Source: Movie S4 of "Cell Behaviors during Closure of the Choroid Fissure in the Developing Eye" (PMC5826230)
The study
The authors use live confocal imaging of zebrafish embryos to follow the cells lining the choroid fissure, a transient opening along the ventral retina and optic stalk whose two lips (nasal and temporal) come together and fuse. They also test which cell behaviours and surrounding tissues matter for fusion.

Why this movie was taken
It is part of the description of individual fissure cells in otherwise untreated embryos. Cells were transplanted between blastula-stage embryos to give mosaic labelling. Red is membrane-targeted RFP, outlining all cells of the ventral eye; green is cytoplasmic GFP, filling transplanted cells, including one in the fissure margin. Single panel; each frame is a Z projection covering 6 µm. The stated interval is 10 min, and the paper describes a 12 h recording from 34 to 46 hours post-fertilization; this file has only 26 frames, so its exact time span is unsure. No clock or scale bar is visible in the two frames checked.

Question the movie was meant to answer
How does a labelled cell in the fissure margin behave over time, in shape, position and number?

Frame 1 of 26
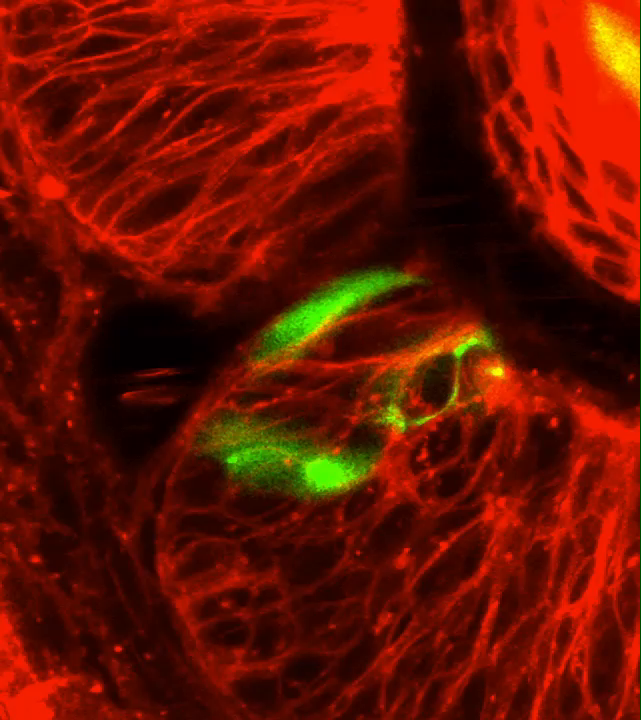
The choroid fissure is a temporary gap in the ventral optic cup, bounded by the nasal and temporal lips of a folded neuroepithelium. Retinal cells normally span this epithelium, with their basal ends toward the lens and vitreous space, and at the fissure the basal lamina continues around each lip. Work in fish and other vertebrates shows that periocular mesenchyme and vessel cells use the opening, and that the basal lamina must be removed before the lips can join into a continuous retina (PMC7215994, PMC7829581). Failure leaves a coloboma.

Here the lips have come close but show no clear fusion: two lobes of elongated, membrane-RFP-outlined cells face each other across a narrow, dim cleft. One end opens onto the vitreous space. The other meets a dark, roughly triangular space that already contains short RFP streaks, as fast-moving cells leave when scanned line by line. It is therefore probably a vessel lumen; in fish a hyaloid vessel occupies this outer part of the fissure (PMC7829581). I cannot tell which lip is nasal.

The mosaic GFP singles out one margin cell. It is a smooth spindle lying along the edge of one lip, with a tapered end toward the lens, so it is still elongated and probably still integrated in the epithelium. Deeper in the same lip are other transplant-derived cells, including thin GFP-filled processes curving around an unlabelled profile. The movie will test whether the margin cell keeps this shape and place, crosses the cleft, divides or dies.

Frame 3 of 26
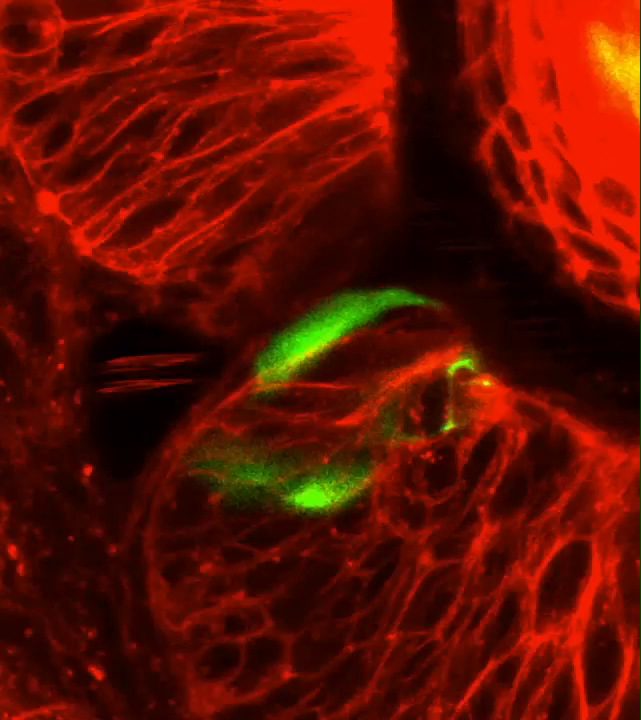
The margin cell holds its place as a single, elongated cell over these frames, with no rounding or division. Its length and thickness stay nearly constant, but its tapered end curves somewhat further around the lip toward the lens, so it is probably adjusting within the epithelium as the lip surface bends. A small shift in the imaged slice could contribute. It sends no visible process across the cleft, and the lips remain unfused.

The thin GFP-filled processes still wrap the unlabelled profile, but their deeper part fades; drift out of the slice explains this as well as retraction does.

The membrane-RFP streaks in the outer space change shape each frame, which supports flowing blood cells in a vessel next to the cleft.

In the opposite lip, a rounded cell stands out near the outer, apical side, possibly preparing to divide, though no chromosome marker confirms it.

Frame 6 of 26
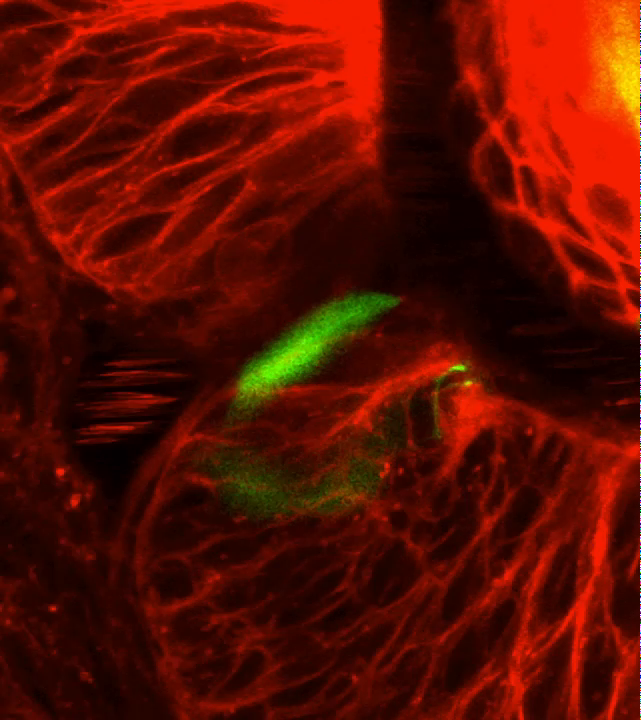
The labelled margin cell remains a single spindle along its lip, with no rounding, division or GFP-filled process across the cleft. It straightens, its lens-side bend falling by more than a third, while its length stays about the same. The basal end has therefore probably been reoriented as the lip reshapes rather than withdrawn, although a small tilt of the slice could also remove the bend. This reverses the curving I described earlier, so that was not a lasting trend.

Across from it, a cell at the margin of the opposite lip appears round, becomes sharply outlined by membrane-RFP, then fades. Mitotic rounding would fit, but no daughters are visible; a cell passing through the slice is also possible. The apical rounded cell noted before also drops from view without visible daughters.

Streaks continue in the outer space and now appear faintly between lens and retina, supporting blood flow there too, probably in hyaloid vessels. The lips remain unfused.

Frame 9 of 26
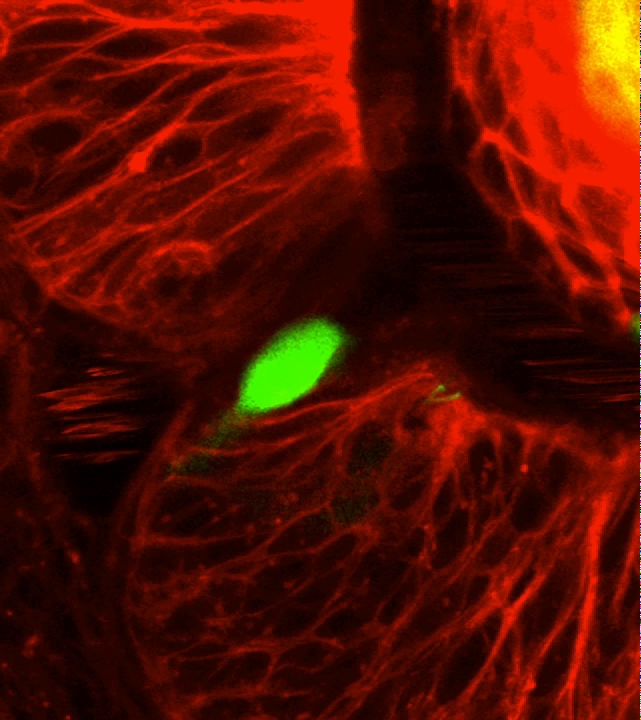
The labelled margin cell abruptly changes from an elongated spindle to a compact oval. It thickens slightly at first, then shortens by roughly a third within one frame interval, drawing in its lens-side end while its GFP becomes much brighter. Cytoplasm gathering into a rounder body would explain this, and early mitotic rounding is one possibility. Nuclear movement within the epithelium, or partial detachment from the basal side, could look similar. The other transplant-derived cells in this lip fade progressively, so a shift in the imaged slice may contribute to both the shape and the brightness.

A faint GFP-filled strand now runs from the oval toward the outer, apical side. It is probably this cell's own apical attachment, though an underlying cell could supply it. The cell remains single, with no division or fragmentation visible.

In the opposite lip, a rounded membrane-RFP contour appears near the outer margin, and deeper in, a small compact RFP-rich body changes shape and place; it could be debris or a motile cell. The lips remain unfused.

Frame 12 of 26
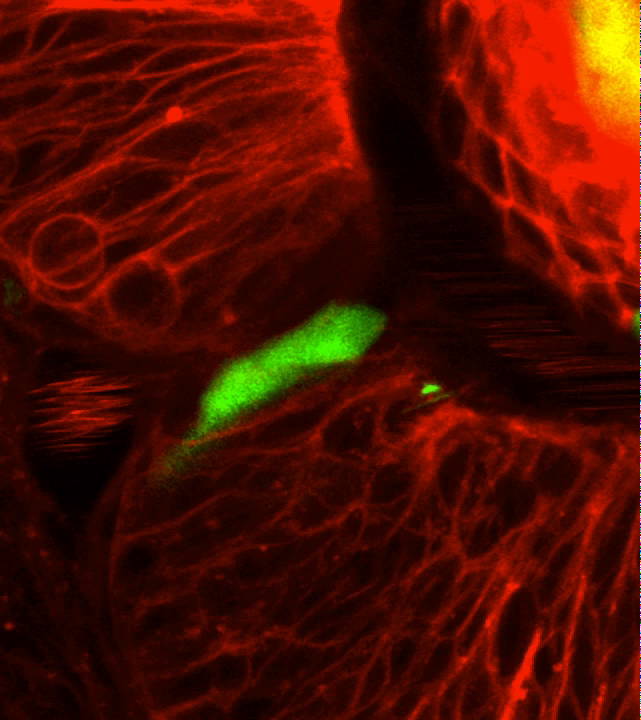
The labelled margin cell probably divides here, so the compaction seen earlier now reads best as mitotic rounding. It first becomes nearly spherical while keeping a thin process toward the outer, apical side and a faint one toward the lens. One frame later it is two-lobed, with a notch and an abrupt step in GFP brightness between the lobes, as expected of two new daughters lying along the lip. The pair then elongates and dims, but two GFP-bright bodies remain with a dip between them. The spherical cell shows no membrane-RFP rim, whereas unlabelled round cells have crisp ones, so the lack of an RFP line between the lobes says little. Without a chromosome or usable membrane marker, one cell re-extending is not excluded.

As the labelled cells re-extend, the dark gap between their lens-side end and the basal edge of the opposite lip roughly halves.

In the opposite lip, two cells near the outer margin become round and sharply outlined, consistent with mitotic rounding near the apical surface.

Streaking briefly stops in both the outer and lens-side spaces, revealing a rounded cell in the outer one, then resumes. A momentary pause in circulation fits, strengthening the blood-flow reading. The lips show no clear fusion.

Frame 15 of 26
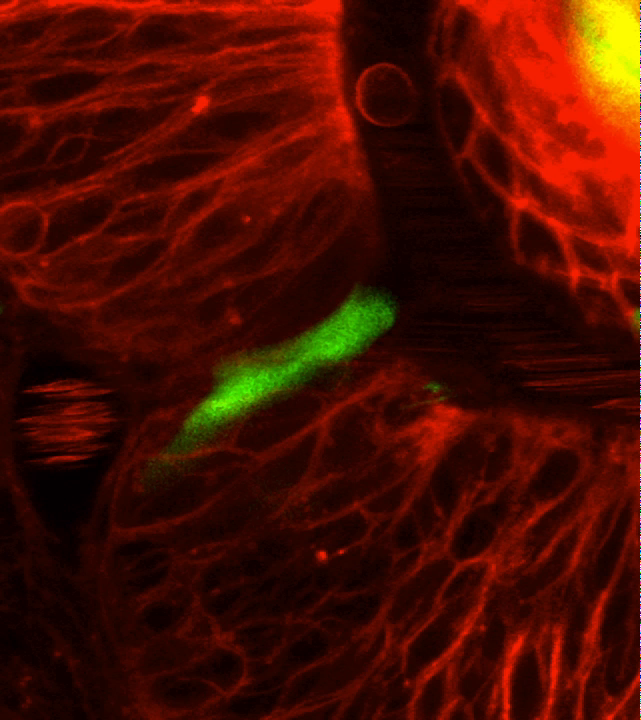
The labelled margin cell, or its probable daughter pair, returns to the elongated form of the fissure epithelium. The GFP-filled body lengthens and thins over these frames, its lens-side end extending slightly toward the vitreous space while a faint tail remains toward the outer, apical side. It keeps two GFP-bright bodies, one toward each end, with a dimmer stretch between them, and a dim shoulder faces the opposite lip. Two daughters lying partly over each other would look like this, which favours division. The labelled cells carry too little membrane-RFP to show a border, so one irregular cell still fits less well but cannot be excluded.

The dark gap between their lens-side end and the opposite lip narrows to about a fifth of the original cell's length, so the mouth of the fissure is probably closing.

The two rounded cells in the opposite lip lose their outlines one after the other, and another appears further out. Mitotic exit is plausible, though no daughters are visible. A rounded contour briefly overlaps the GFP tail, probably an unlabelled neighbour.

A round cell also appears between lens and retina. Its crisp outline means it is nearly stationary, unlike the streaking blood cells, but its identity is unclear. Fusion is still not evident.

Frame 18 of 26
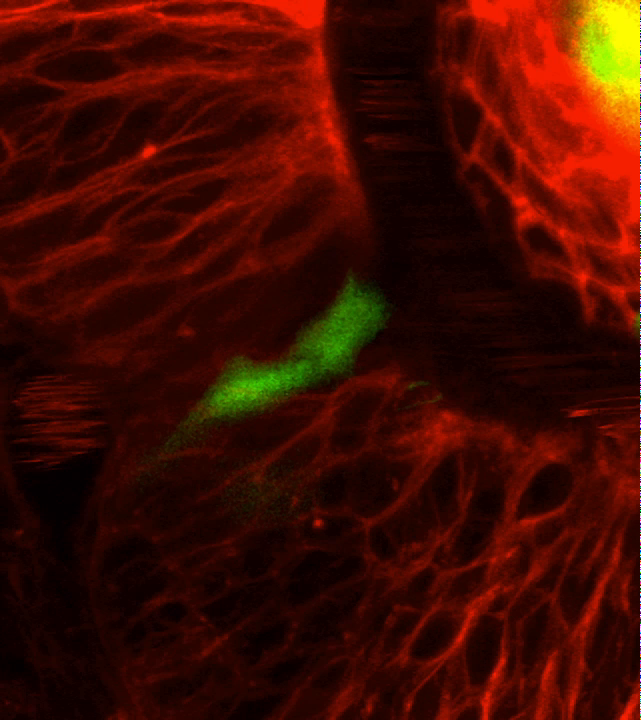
The labelled margin cell, or its probable daughter pair, changes from a spindle into two lobes joined by a waist. By the second frame of this interval the lens-side lobe is broad and dimmer, while the outer lobe is brighter and keeps its thin tail toward the apical side. GFP at the waist briefly falls to about a third of the brightness of the lobes. Two daughters regaining epithelial shape end to end along the lip would explain this, further favouring division. However, GFP is still traceable through the waist, and these cells have no resolved RFP border to settle it, so one cell bent between neighbours is not excluded.

The lens-side lobe also grows a pointed corner toward the opposite lip, beside the vitreous space. This may be a basal protrusion exploring the narrowing mouth of the cleft, although spreading against a reshaping lip would look similar. Contact is not resolved, nor is fusion.

The round cell between lens and retina is gone one frame later, and streaking appears there, so it was probably a blood cell that paused briefly.

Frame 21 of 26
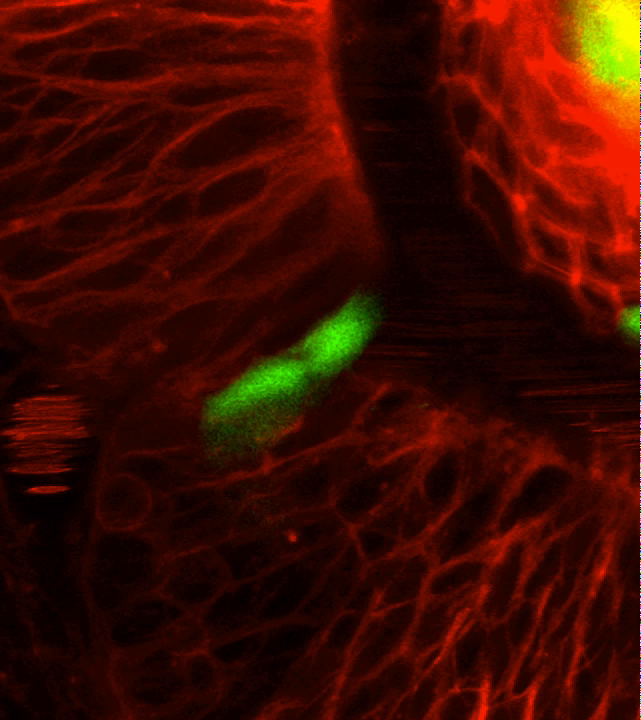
The labelled margin cells now look more like two neighbours than one bent cell, which strengthens the case for the earlier division. A small GFP-free gap first opens at the waist, bordered by thin strands. It closes a frame later, and the lobes then lie end to end with a sharp notch between them. Probably the daughters are shifting their contacts as they regain epithelial shape, although no border between them is directly marked.

The mouth of the fissure closes in this slice: the basal edge of the opposite lip now runs down to the labelled lens-side tip with almost no dark gap between them. The tip stays pointed toward that lip for two frames, then blunts. This looks like contact, but neither junctions nor basal lamina are marked, so fusion remains unresolved.

A third GFP body develops where the apical tail had been. It begins as a dim patch, becomes rounded and joined to the outer lobe by a short neck, then appears as a fainter band alongside it, partly edged by membrane-RFP. Either cytoplasm or a nucleus moved within an outer daughter, or another transplant-derived cell entered the slice; the latter would mean part of the "tail" was never this cell's.

A neighbour beside the outer vessel rounds, possibly before mitosis.

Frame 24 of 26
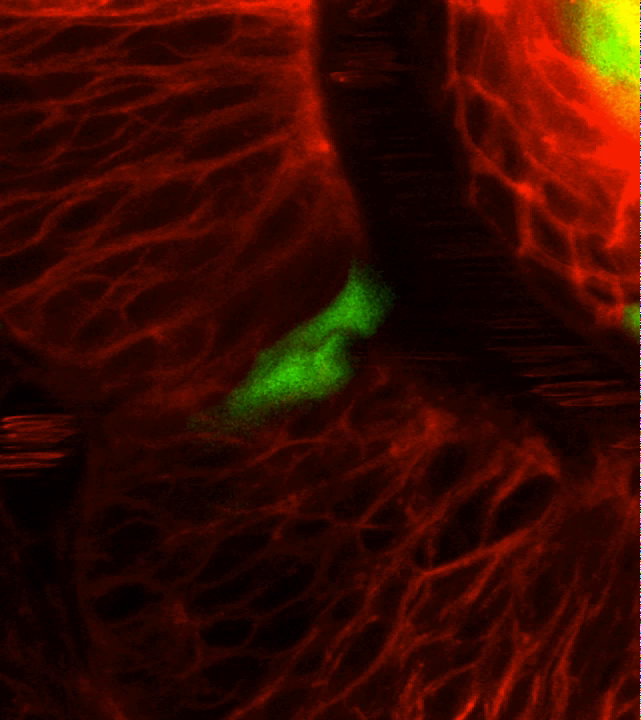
The labelled margin cells, probably two daughters, are pushed out of shape and then recover as an unlabelled neighbour probably rounds up beside them. A round, GFP-free profile, faintly outlined by membrane-RFP and about as large as earlier rounded cells, first indents the outer lobe, which bends into a thin cap around it. The GFP body then shortens and thickens toward the lens, leaving only a dim patch beyond the neighbour. One frame later the round profile is gone and the outer lobe again tapers apically. Mitotic rounding of the neighbour would explain such a brief push, though no daughters are clear and a cell passing through the slice could look similar.

A small GFP-free gap reopens at the waist and becomes a notch facing the labelled cells' own lip. This again favours two partly overlapping cells, although GFP remains continuous beside it. The third GFP body does not persist separately; its signal probably shifted into the outer lobe or left the slice.

The lens-side lobe regrows its sharp point along the vitreal surface toward the opposite lip, so this protrusion recurs. Unlabelled elongated profiles of that lip lie directly alongside the labelled cells, with no clear cleft between them, but fusion is unproven.

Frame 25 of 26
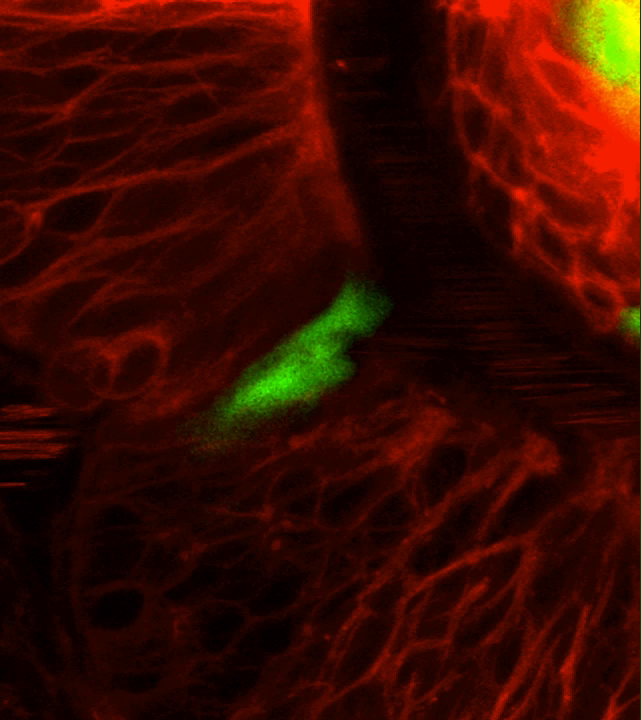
Two rounded, unlabelled cells now sit side by side in the opposite lip near the outer vessel, a short way apical to the labelled margin cells. Membrane-RFP outlines a bright ring and a fainter one with a shared boundary between them, where the previous frame showed only faint, incomplete contours. Each is somewhat smaller than most of the single rounded cells seen earlier in this lip. A recent division near the apical surface, where retinal progenitors usually divide (PMC2791877), would look like this. Unlike the earlier rounded cells, these may show a daughter pair, though two separate rounded cells overlapping in the projection are not excluded.

The labelled margin cells, probably two daughters, become smoother and more spindle-like. The split at the waist closes to a shallow notch facing their own lip, and the pointed lens-side tip blunts while still meeting the opposite lip's basal edge without a visible gap. GFP runs continuously along the body, so this frame alone would not show two cells. The apical tail persists faintly, consistent with continued attachment. Streaking indicates continuing blood flow in both spaces; fusion remains unproven.

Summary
The choroid fissure closes when nasal and temporal neuroepithelial lips meet and lose their basal lamina (PMC7215994, PMC7829581). Times assume 10 min per frame (about 4 h, the last frame being blank); a 12 h span would make them nearly threefold longer. The labelled cell's two rounded frames before two lobes fit 10 min better, as prometaphase to anaphase takes 7–12 min in zebrafish hindbrain (PMC2727499).

At the start, a GFP-filled margin cell lay as a smooth spindle along one lip, beside a dim cleft opening toward the outer vessel. It bent, then straightened by 50 min (frame 6) without shortening. Around 80 min (frame 9) it compacted by about 30%, was spherical at 90 min and two-lobed at 100 min, probably dividing. By 140 min (frame 15) the labelled cells were elongated again, with two GFP-bright bodies. From about 160 min (frame 17) they formed two lobes that shifted, parted slightly and rejoined through 240 min (frame 25).

The fissure mouth closed in this slice. The dark gap between the labelled tip and the opposite lip's basal edge, about 30–40% of the original cell's length at first, widened during rounding, narrowed from 100 min (frame 11) and was almost gone from 180 min (frame 19). Meanwhile the outer vessel, carrying streaking blood cells, receded from roughly 0.3–0.5 to 0.9–1 cell length from the labelled cells. Other work describes fusing lips displacing a hyaloid vessel this way (PMC7215994). Without junction or basal lamina markers, fusion remains unproven.

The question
The movie answers this largely for shape and position. The margin cell changes from spindle (frames 1–8) to compact oval (9), sphere (10) and two lobes (11–12), then re-elongates (13–15) and remodels at a waist (16–25). It stays at the fissure margin, but its neighbourhood changes: its lens-side tip repeatedly points toward the opposite lip (frames 17–20 and 22–24) and ends beside that lip's basal edge, while notches face its own lip (24–25). No process is resolved crossing the cleft. One cell probably becomes two: two GFP bodies persist from frame 11 through 21, with waist GFP falling to about a third in frame 17 and a gap in 19. The lack of a membrane-RFP border is not evidence against this, because the labelled cell shows no RFP rim even when spherical. One irregular cell is not fully excluded. I saw no death or fragmentation.

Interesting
1. The margin cell rounds up while keeping thin processes toward both surfaces (frames 9–12), so it may divide away from the apical surface, unlike most retinal progenitors. Some zebrafish telencephalic progenitors divide subapically while keeping an apical attachment (PMC5356445). Confidence is moderate to low. Histone-labelled chromosomes, an apical marker and full-depth stacks would test it.

2. An unlabelled neighbour's rounding coincides with indentation and recovery of the labelled cells (frames 22–24). Mitotic rounding may help rearrange the margin. Confidence is low, because a cell crossing the slice could look similar. Faster imaging with a chromosome marker, then blocking mitotic entry, would test its contribution to closure.

3. The mouth gap shrinks as the probable daughters re-extend (frames 11–19), so division and re-extension may help bridge the lips. Confidence is low: this is one cell in a thin slice, and the opposite lip also bends toward it. Differently labelled lips with live laminin and junction markers, with and without division, would show whether contact depends on it.

